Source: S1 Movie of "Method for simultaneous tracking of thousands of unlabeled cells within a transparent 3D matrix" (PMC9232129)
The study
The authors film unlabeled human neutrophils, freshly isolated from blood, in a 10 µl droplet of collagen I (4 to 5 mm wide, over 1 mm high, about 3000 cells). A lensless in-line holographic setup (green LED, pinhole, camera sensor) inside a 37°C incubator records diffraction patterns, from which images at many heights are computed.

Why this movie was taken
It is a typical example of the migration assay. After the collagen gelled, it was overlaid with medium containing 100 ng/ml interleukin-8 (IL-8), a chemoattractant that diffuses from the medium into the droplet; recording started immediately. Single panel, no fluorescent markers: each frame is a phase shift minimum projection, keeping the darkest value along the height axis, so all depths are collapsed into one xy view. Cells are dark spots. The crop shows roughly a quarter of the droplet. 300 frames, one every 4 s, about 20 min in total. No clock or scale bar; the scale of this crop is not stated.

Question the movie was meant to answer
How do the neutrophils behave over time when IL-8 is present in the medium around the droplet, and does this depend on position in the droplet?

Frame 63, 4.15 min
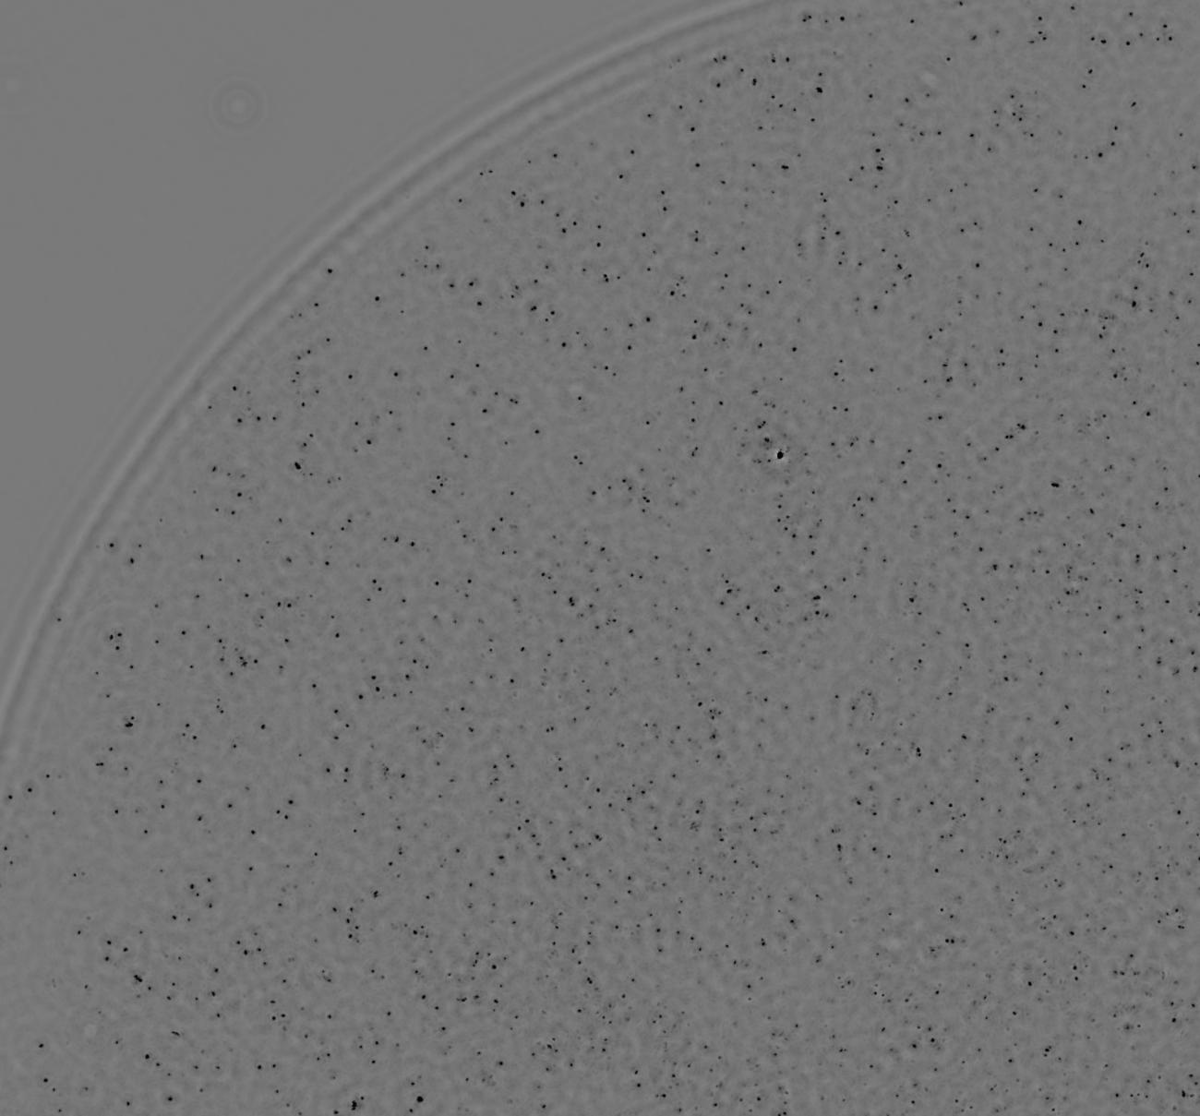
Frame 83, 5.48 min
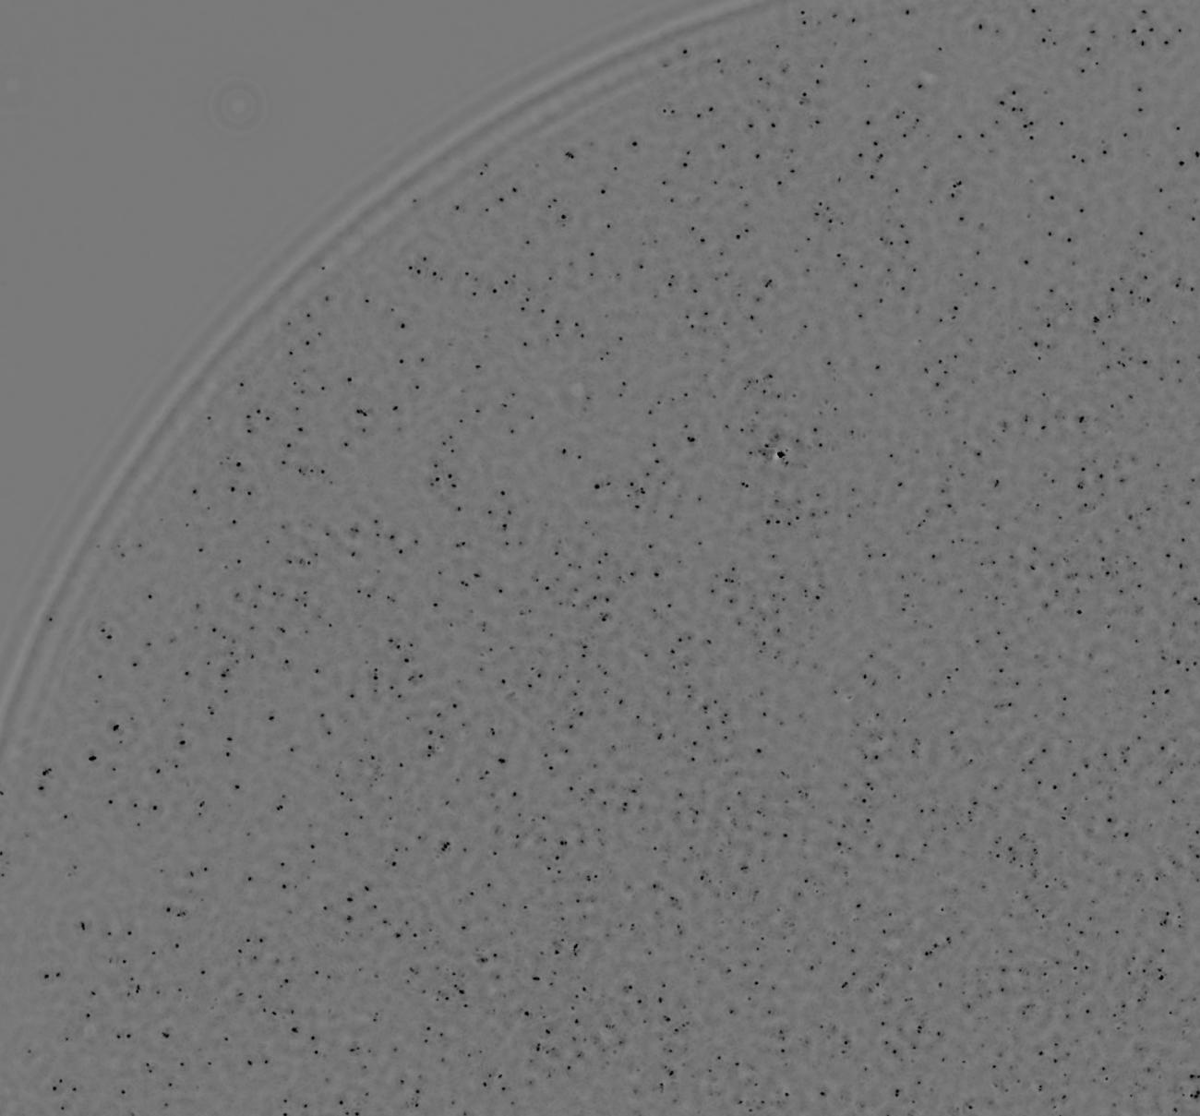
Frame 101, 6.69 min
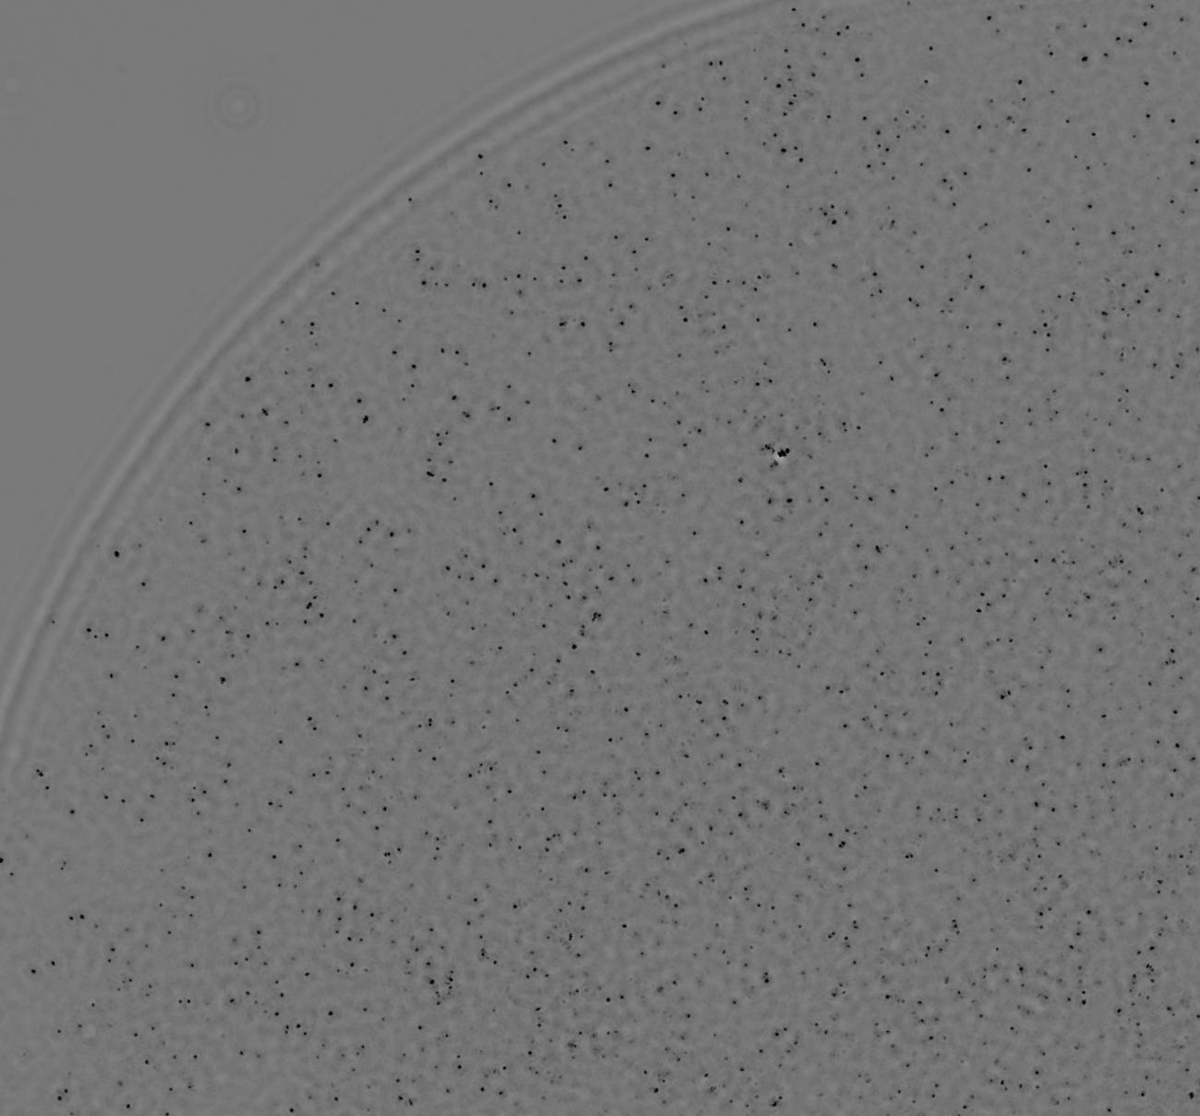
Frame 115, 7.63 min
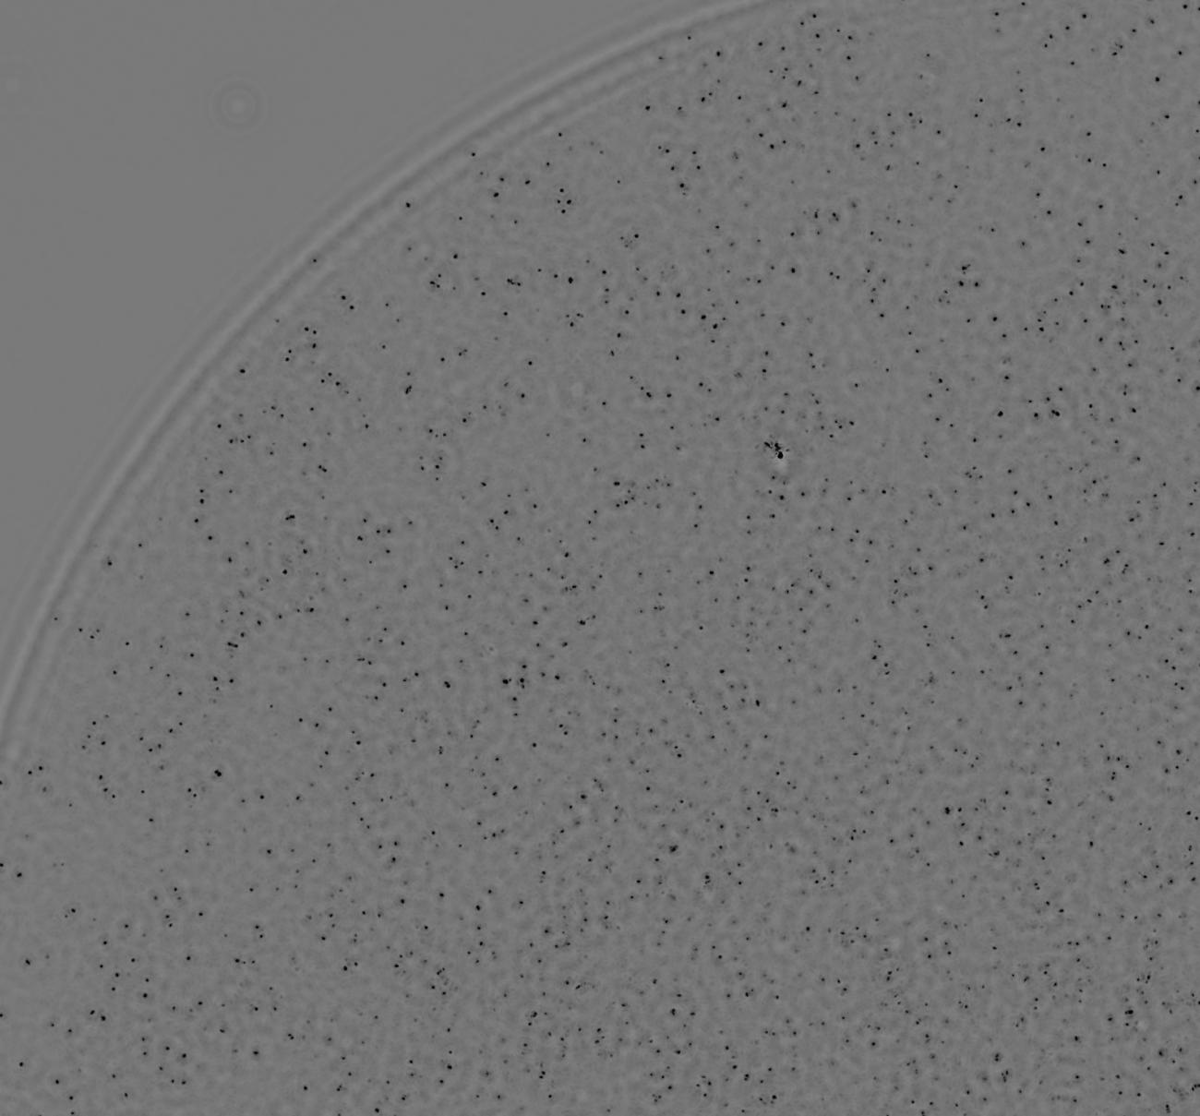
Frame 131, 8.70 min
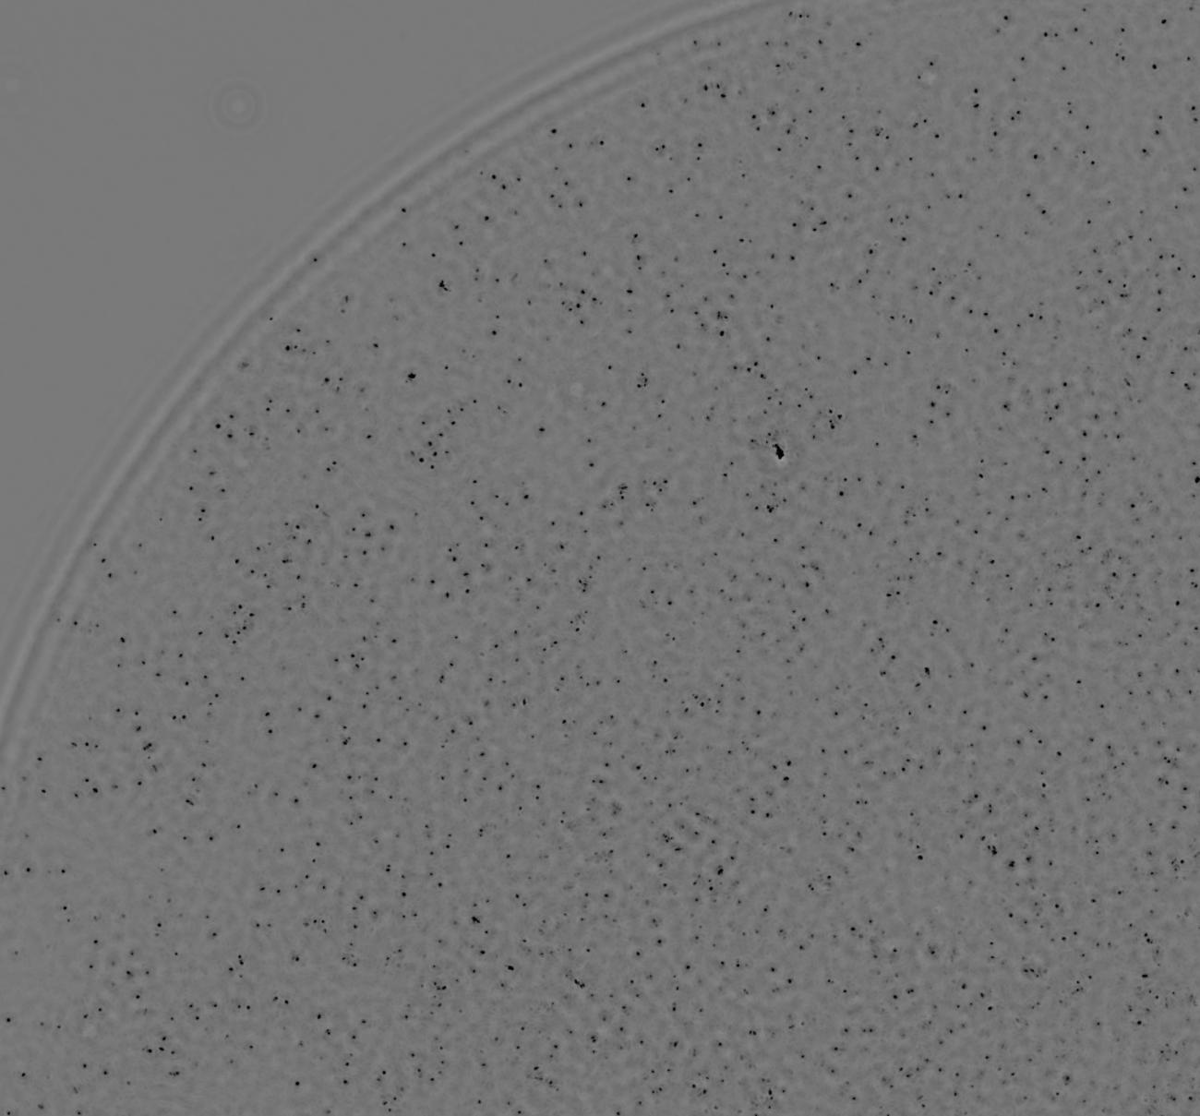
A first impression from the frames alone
Direction fades while motility persists, and is lost at the edge first. Outward movers in the belt fall from about 80% to about 60 to 70%, while net speed stays near 15 to 20 µm per minute and nearly all cells keep crawling. Beside the rim the preference is weak for most of the movie and absent by about 18 min. Movement and steering therefore separate in time and in place. An IL-8 gradient that flattens from the surface inward would explain it. Receptor desensitisation, which should be most advanced where cells met IL-8 first, predicts the same order, as might degradation or uptake of IL-8 by the cells.

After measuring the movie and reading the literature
Neutrophils keep crawling but lose outward direction
White blood cells in a collagen droplet keep crawling at full speed for 20 minutes while their preference for moving out toward the attractant fades; near the rim the preference is weaker from the start and so reaches zero first, but it does not fade faster there.

Neutrophils in this droplet start crawling as IL-8 reaches them and do not stop. What fades is their sense of direction. The cause cannot be shown from this movie: IL-8 was not imaged, and no uniform-IL-8 or late-step movie is available.

I tracked the dark spots through 300 frames and measured one-minute displacements against the fitted rim. In the belt 300-1300 um inside it, 3135 of 3883 moving displacements went outward at 2-5 min and 2698 of 4244 at 17-20 min. At that late time 4244 of 4681 still counted as moving, and speed had not fallen. All three sectors and five tracking settings agree.

The claim that the edge loses direction first must be narrowed. Between 50 and 300 um the counts are 663 of 952 early and 535 of 1017 late, which is indistinguishable from chance. But the loss is the same size as in the belt (difference -0.002, interval -0.099 to 0.092). The edge starts lower and so reaches zero sooner. The proportional loss is larger at the edge, but not significantly. The few displacements in the last 50 um still point outward. Deeper than 1300 um direction hardly changes.

The paper already plots the fading. Fig 3C, from this experiment, shows speed on a plateau while outward velocity falls from about 5 to 3 um/min, and Figs 4, 5 and 7 repeat it. It calls the gradient stable. In their reply to reviewers the authors say they examined speed along the radius, found it inconclusive because the dome is projected, and omitted it. I found no analysis of direction by radius. The same projection caveat applies to my zones.

The likeliest reading is passive flattening with near-saturated receptors at the surface. A model without adaptation reproduces the depth-time map with correlation 0.91. Fig 3C also shows the rise in mean height slowing, which argues against headings simply rotating upward (by eye). Against this, one decay clock since local onset, as in desensitisation, fits better (59.9 against 85.0 chi2), though with free amplitudes; depth-specific rates improve it modestly. Desensitisation stays open. Uptake of IL-8 should sustain the gradient, so I rate it low (inference).

The principle is known: dendritic cells lose direction as a CCL19 gradient flattens (PMC8033042) or on a plateau (PMC9395945). What is added is a projected-depth split of direction in human neutrophils, from one droplet and one movie.

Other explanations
1. Receptor desensitisation or internalisation, about 30% as main cause. For: one decay clock since onset fits, and edge and belt lose direction by the same amount. The paper invokes internalisation for lower speed at high dose. Against: depth-specific rates fit better (41.8 for 56 df; gain 18 for 7 parameters, p about 0.01 by hand), 0.06-0.10/min near the edge and 0.014-0.03/min inside, with overlapping intervals; speed does not fall. Dose-dependent desensitisation survives.

2. IL-8 uptake or degradation, about 5%. It should sustain an outward gradient in a gel facing 1 ml of medium (inference, not tested).

3. Headings rotating up out of projection (the stated refutation), about 5%. Fig 3C, same experiment: mean height rises about 10 um/min in the first 5 min and about 2 um/min in the last 5 (read by eye), so upward drift fades too. Limit: this is an ensemble mean; single-cell height is too noisy (Fig 2D), so the 3D test cannot be run here.

4. Depth mixing. The authors state that the dome puts cells of different height near the surface at different radii. This blurs every zone, so projected depth is not true distance to the surface. It could weaken edge-belt contrasts; the cap model includes it with assumed cell heights.

5. Cells returning from the rim. Excluding tracks that had come within 80 um leaves the edge decline, 0.71 to 0.53. Partial: tracks are short and only 33 displacements were excluded.

6. Mislinking, drift. Tracks of >=60 detections agree; drift is too small after 4 min.

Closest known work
Nearest: PMC9232129 (source, opened), same experiment; it already plots declining outward velocity at constant speed. What is left as new is only the split of direction by projected depth.

PMC8033042 (opened, passages): dendritic cells toward CCL19 get gradually less directional as the dextran-reported gradient loses steepness over hours. Same principle; other cell, chemokine and geometry; no depth map in the passages read. This is the nearest independent paper.

PMC9395945 (opened, passages): dendritic cells persistent in a steep CCL19 region, less so on a near-uniform 50 nM plateau; controlled gradient.

PMC7066204 (opened, passages): saturating attractant leaves random movement without steering; simulation and Dictyostelium.

PMC9234131 (opened, passages): labelled chemokines in collagen do not follow dextran, so dextran is an imperfect proxy for IL-8 in the source and in my argument.

PMC3526591 (opened, passages): human neutrophils, IL-8, 3D collagen; motile fraction rises then falls, unlike here.

PMC4320071 (opened, passages): neutrophils in collagen with CXCL8; no depth-time map in the passages read.

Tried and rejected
Edge-first as a faster loss: tested directly and not found (drop difference -0.002 [-0.099, 0.092]). Raw concentration gradient as cue: poor fit. Adaptation added to the occupancy model: no gain on the grid tried. Aligning on local onset: zones do not collapse because amplitude differs with depth. Drift, sector, threshold, window, track length and returning cells: none removes the decline. True 3D distance to the surface: cannot be measured from this projection. Searches found no depth-resolved map for neutrophils in IL-8, but cover titles and abstracts only.

